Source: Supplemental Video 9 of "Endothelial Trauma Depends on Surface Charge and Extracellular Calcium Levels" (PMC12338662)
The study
The authors expose endothelial cells to histones, positively charged proteins released into the blood in trauma and sepsis, and test how calcium entry, extracellular calcium and membrane surface charge bear on the response. The calcium ionophore ionomycin is used for comparison.

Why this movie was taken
It is one of a set of examples of plasma membrane behaviour in living cells after histones or ionomycin; this one is histones. Cultured human endothelial cells (EA.hy926) on glass are labelled with FM1-43, a dye that fluoresces in lipid bilayers; it normally does not cross an intact plasma membrane but can stain internal membranes of damaged cells. Methods give 50 µg/mL histones, 2 µM dye and one 2D image per second; calcium for this clip is not stated (probably 1.2 mM). Top: full field in grey, about 490 µm wide, drawn in perspective, with a white box. Bottom: the boxed region enlarged (about 70-97 µm wide), in false colour, apparently blue to green to white with rising intensity. The clip covers 14 min at 96x, about 4 s per frame; no clock, and the delay after histone addition is not stated.

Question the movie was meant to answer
What happens to the shape of the plasma membrane and the distribution of the dye in cells exposed to histones, and do neighbouring cells behave alike?

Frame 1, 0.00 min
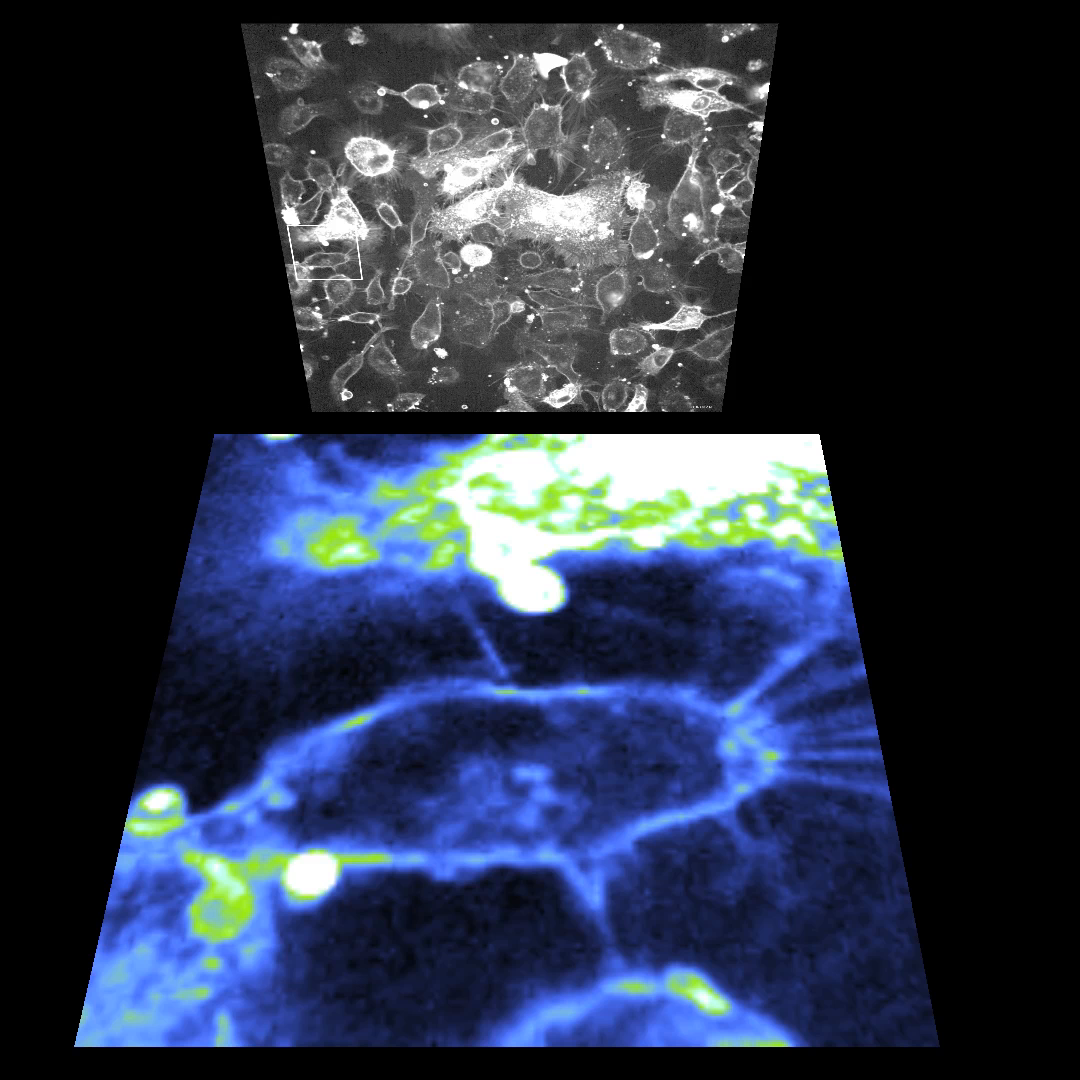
These cultured endothelial cells each depend on a plasma membrane that holds calcium roughly ten-thousand-fold lower inside than out, and whose inner leaflet and surface sugars carry negative charge. Histones, being strongly cationic, bind such surfaces; in other work they permeabilise membranes and let calcium in, which can trigger blebbing, vesicle shedding, lipid scrambling and either repair or death. FM1-43 reports this in two ways: it outlines the cell while the membrane is a barrier, and floods the internal membranes once that barrier fails.

The population is already mixed. The central enlarged cell still excludes most dye: FM1-43 traces a thin, continuous outline, with only faint internal patches, probably endocytosed membrane. It remains anchored by fine processes that fan out from one end and reach toward neighbours, resembling retraction fibres, so it has probably pulled back from a wider spread. The cell above it, by contrast, is loaded with dye throughout, consistent with lost integrity, and a rounded, bleb-like body protrudes from its edge. Smaller bright spheres sit against the central cell's other end; they could be its own blebs or vesicles from neighbours. Across the field, a few heavily stained cells lie among many merely outlined ones. Because histone timing is unknown, this is not necessarily an uninjured baseline.

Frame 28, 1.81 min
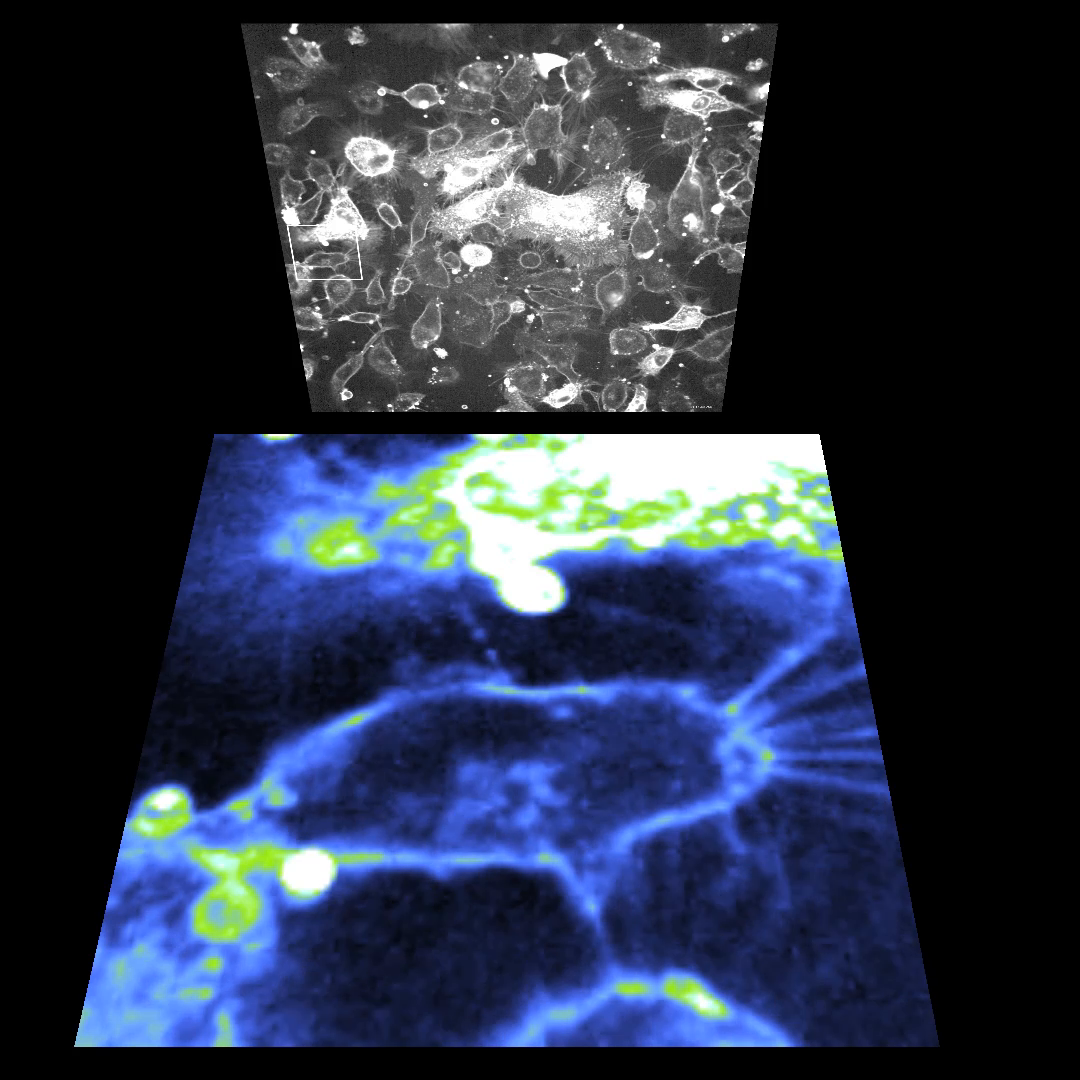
The central cell still holds its barrier, but its surface is becoming unstable at one place. The fine process from its flank toward the dye-loaded neighbour starts as a nearly continuous line, turns beaded by about 1 min and is now a row of faint dots. This looks like pearling: a membrane tube that loses its actin support, or whose tension or curvature changes, can become unstable and break into beads. Beside its base, a faint membrane fold that was not distinct at the start has lifted off the cell outline since about 0.5 min and is slowly strengthening, perhaps a ruffle or membrane loosened from the cortex. Calcium entry weakening actin, or histones binding the membrane, could drive both changes, but neither is measured here, and focus could also make the process look broken.

The rest of the cell is nearly stable, although strands and small folds at the end away from the fibres brighten gradually. The thicker fibres and the process to the lower neighbour remain continuous. The internal patches rearrange without gaining dye overall, which fits ongoing membrane traffic. The loaded neighbour keeps its bleb at about the same size. Elsewhere in the field at least one cell is already taking up FM1-43 steadily around its nucleus, so barriers are failing in other cells while this one holds.

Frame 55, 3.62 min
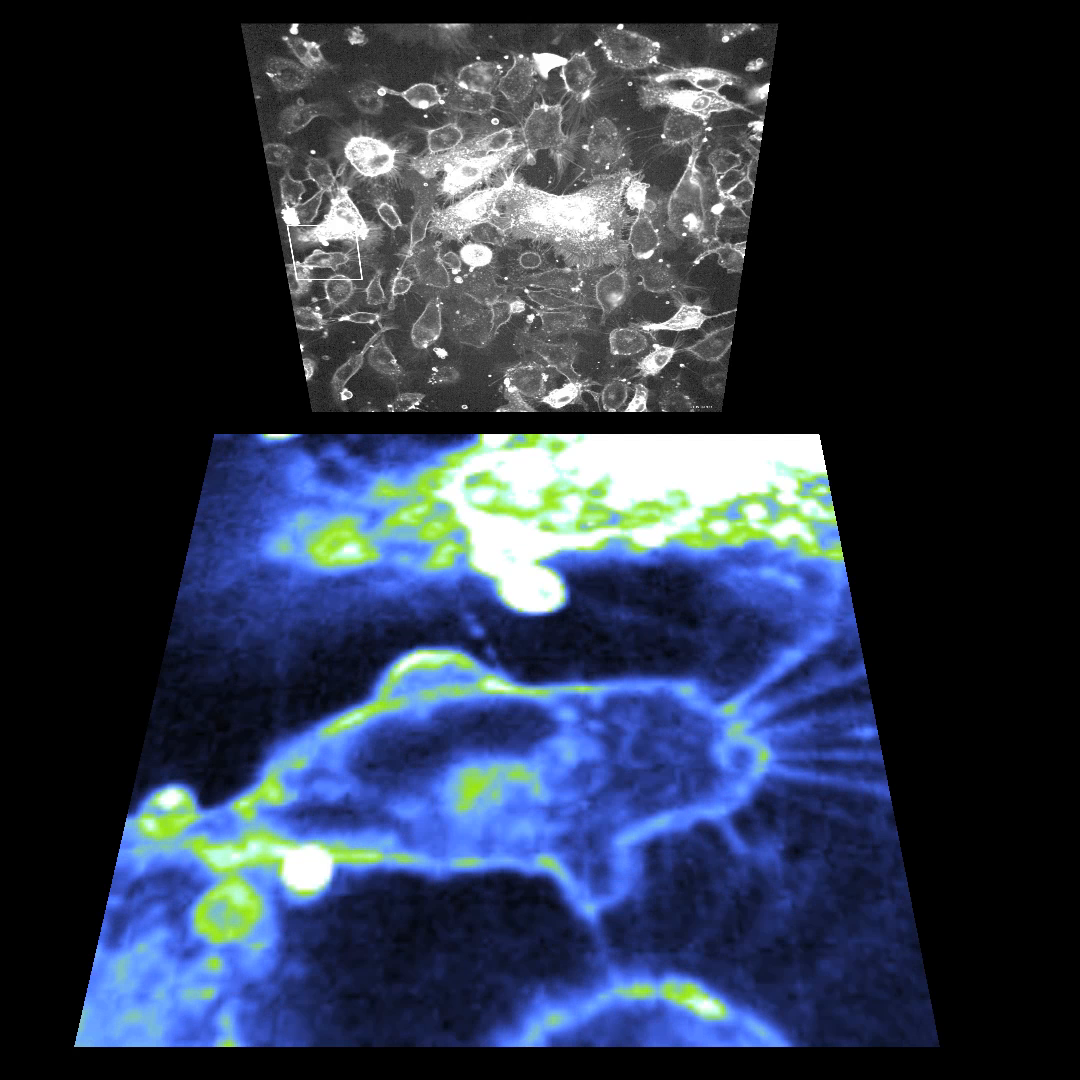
The central cell is now losing its barrier, and blebbing begins at nearly the same time. Until about 2.7 min its interior staining is unchanged, though the faint fold on its flank keeps strengthening. Then a small spot inside that fold, beside the base of the beaded process, brightens, and over roughly 45 s the fold inflates into a dome about 10 µm wide and 5 µm high. Such a bleb probably forms where membrane detaches from a weakened actin cortex and internal pressure pushes it out.

FM1-43 starts to rise in the internal membranes within seconds of that spot, slowly at first and clearly by 3.6 min. This is too quick and widespread for the earlier endocytic traffic alone, so dye is probably leaking in. The patch beside the dark oval, probably the nucleus, is likely Golgi, endosomes or ER. The outline brightens too, perhaps through lipid scrambling or inner-leaflet access. From about 3.4 min the pointed base of the lower process also begins to round on its fibre-bearing side, so cortical weakening is probably not confined to the first bleb. Calcium entry could link these changes, but it is not measured.

The neighbours in the enlarged region stay essentially as they were, so the response does not simply pass from cell to cell.

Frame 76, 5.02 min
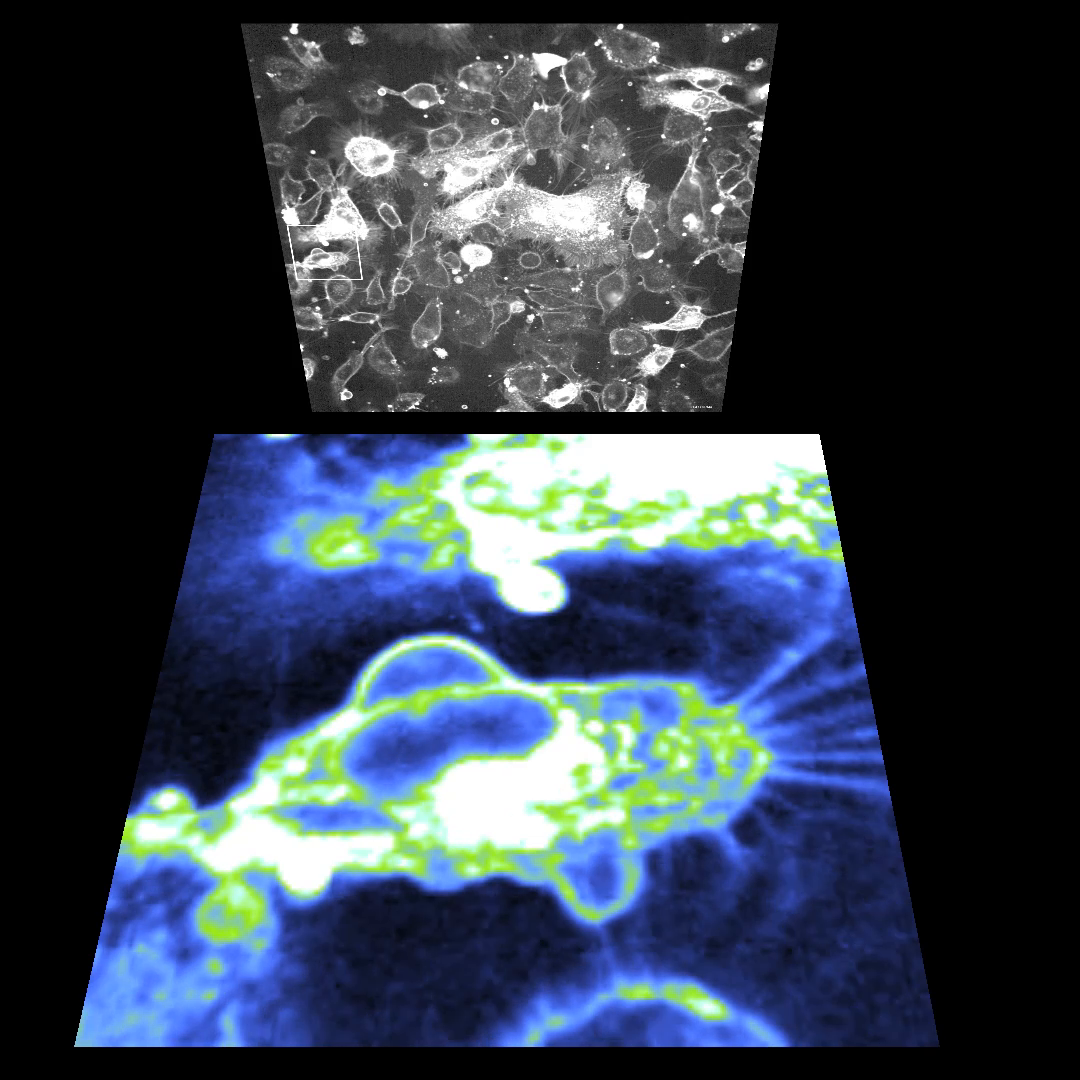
The central cell's barrier has now failed: FM1-43 floods its internal membranes within about 80 s, far faster than endocytosis could deliver it. The patch beside the nucleus brightens first, and the meshwork toward the fibre-bearing end follows almost a minute behind, climbing steeply from about 3.8 min. This order could mark spread from an entry site, or simply denser membrane near the nucleus; display saturation exaggerates that patch's size. The dark oval gains a sharp rim, as expected for a nuclear envelope continuous with stained ER, which supports calling it the nucleus.

The first bleb roughly doubles in profile area, mostly before 4.2 min, then stalls at about 7 µm high without retracting. Its lumen stays smooth and faint, so it probably holds cytosol while residual cortex keeps organelles out. Pressure may have equalised, with too little new actin assembled to pull it back; in cells that bleb and recover, expansion usually stops within 10–30 s and a rebuilt cortex retracts the bleb over 1–2 min (PMC4632591). The rounding base of the lower process fills out into a distinct second bleb. The retraction fibres hold, and neighbours in the enlarged region show no comparable change, though another cell in the wider field is loading much more gradually.

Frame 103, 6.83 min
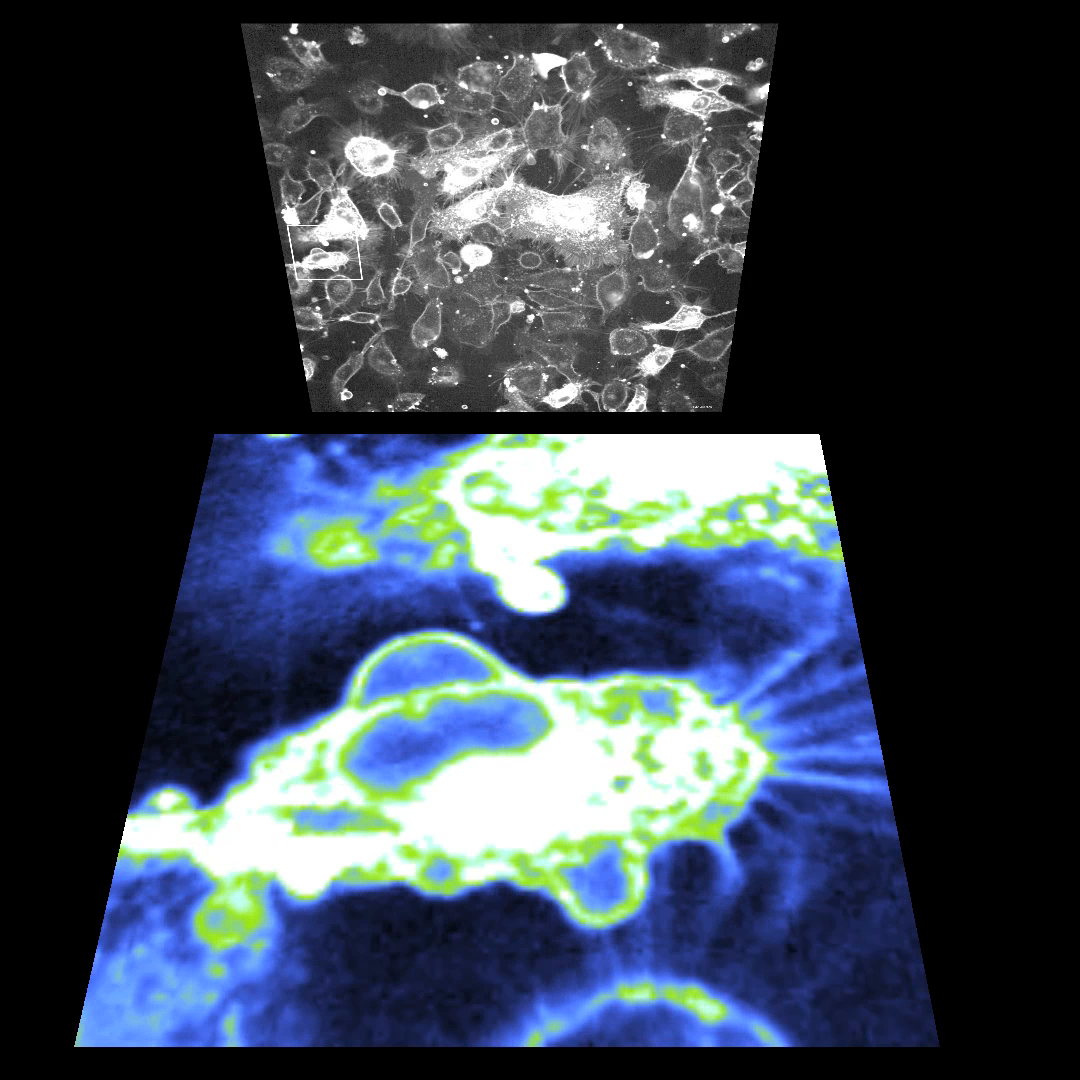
The central cell shows no sign of resealing: FM1-43 keeps accumulating for nearly two more minutes, so the flooding described earlier was only the early phase. The perinuclear staining extends into the fibre-bearing end, where separate bright organelles merge into an almost continuous meshwork by about 6.2 min. A steady climb fits a persistent leak, with abundant internal membranes acting as a sink for dye; in wounded muscle cells a plateau in FM1-43 is read as repair and an unabated rise as failure to repair (PMC7432481). Dye already inside could also be redistributing, and display saturation near the nucleus hides any plateau there. The retraction fibres and the thin threads toward the lower neighbour brighten too, perhaps because dye now reaches their inner leaflet.

Mechanically, the first bleb pauses until about 6 min, then starts to swell again slightly, while the second rounds further; neither retracts, as expected if actomyosin cannot rebuild a contractile cortex. Both lumens and the nucleus remain comparatively poor in membrane. The footprint holds, so lost barrier function has not meant detachment. The lower neighbour still excludes dye, but in the wider field a faint, previously quiet cell begins loading around its nucleus at about 6 min, reinforcing the cell-to-cell difference in timing.

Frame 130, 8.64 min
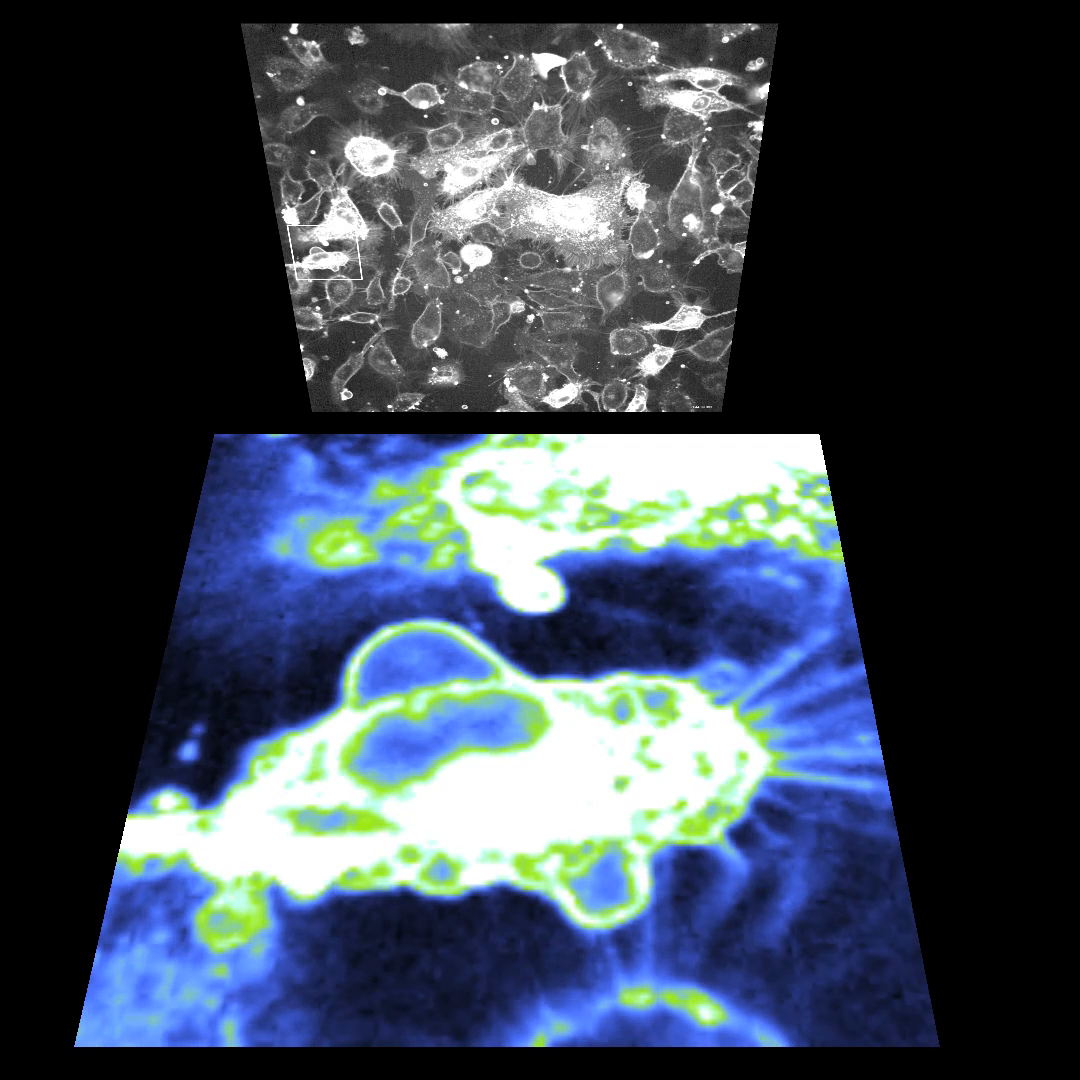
The injured cell's first bleb has resumed growth after its pause: the dome rises by about one and a half micrometres over this interval and its profile area grows by over a third, several times more slowly than when it formed but without retracting. Renewed growth could reflect a residual or rebuilding pressure, perhaps osmotic water entry through a leaky membrane, acting on membrane with little cortex to resist it; neither pressure nor actin is measured.

FM1-43 still rises modestly, strengthening the bleb's rim, filling more gaps in the meshwork toward the fibre-bearing end and brightening the fibres, so dye uptake into internal membranes is probably approaching saturation rather than being reversed by repair, though display clipping hides part of this. Organelles remain outside the bleb's lumen, which begins to dim as the bleb enlarges, and the nucleus keeps its overall shape.

The second bleb holds nearly constant, the retraction fibres persist, and the lower neighbour still excludes dye, so nearby failure has not spread to it. Meanwhile the cell that began loading in the wider field at about 6 min becomes strongly stained around its nucleus, a second failure starting roughly three minutes after the first cell's.

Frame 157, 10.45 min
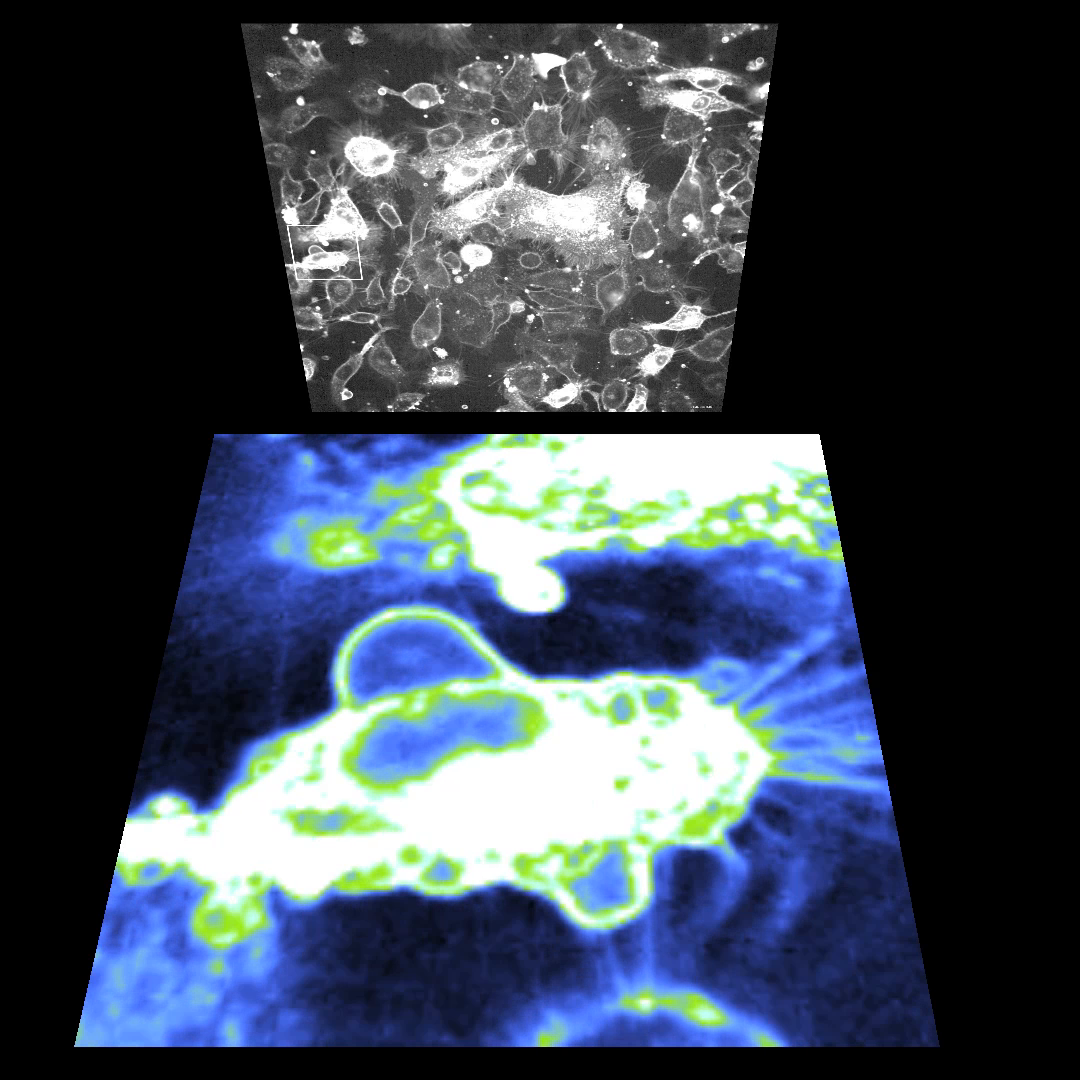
The first bleb keeps growing outward, so the driving pressure has not fully dissipated and the cell still cannot pull it back. Over this interval the dome rises by about another one and a half micrometres, gradually, and its flank away from the fibre-bearing end moves out by about two and begins to bulge over its base while the opposite shoulder stays put. The membrane is therefore probably peeling or stretching most easily on one side, with firmer cortical attachment on the other.

The outline of the dome lengthens by roughly a sixth, and since isolated lipid bilayers tend to rupture at 2–4% area strain (PMC8564416), extra lipid probably flows in from folds or the adjoining cell surface, unless the bleb is also changing shape out of focus. FM1-43 still traces an unbroken rim, with no sign of bursting or shedding.

Inside, the dye fills a few more gaps in the meshwork. The nucleus, second bleb and retraction fibres hold, the fibres still brightening, and the lower neighbour still excludes dye. In the wider field a long, thin cell suddenly loads with FM1-43 along its neck within about half a minute, near 9.4 min, so another barrier probably fails abruptly after staying intact for over nine minutes.

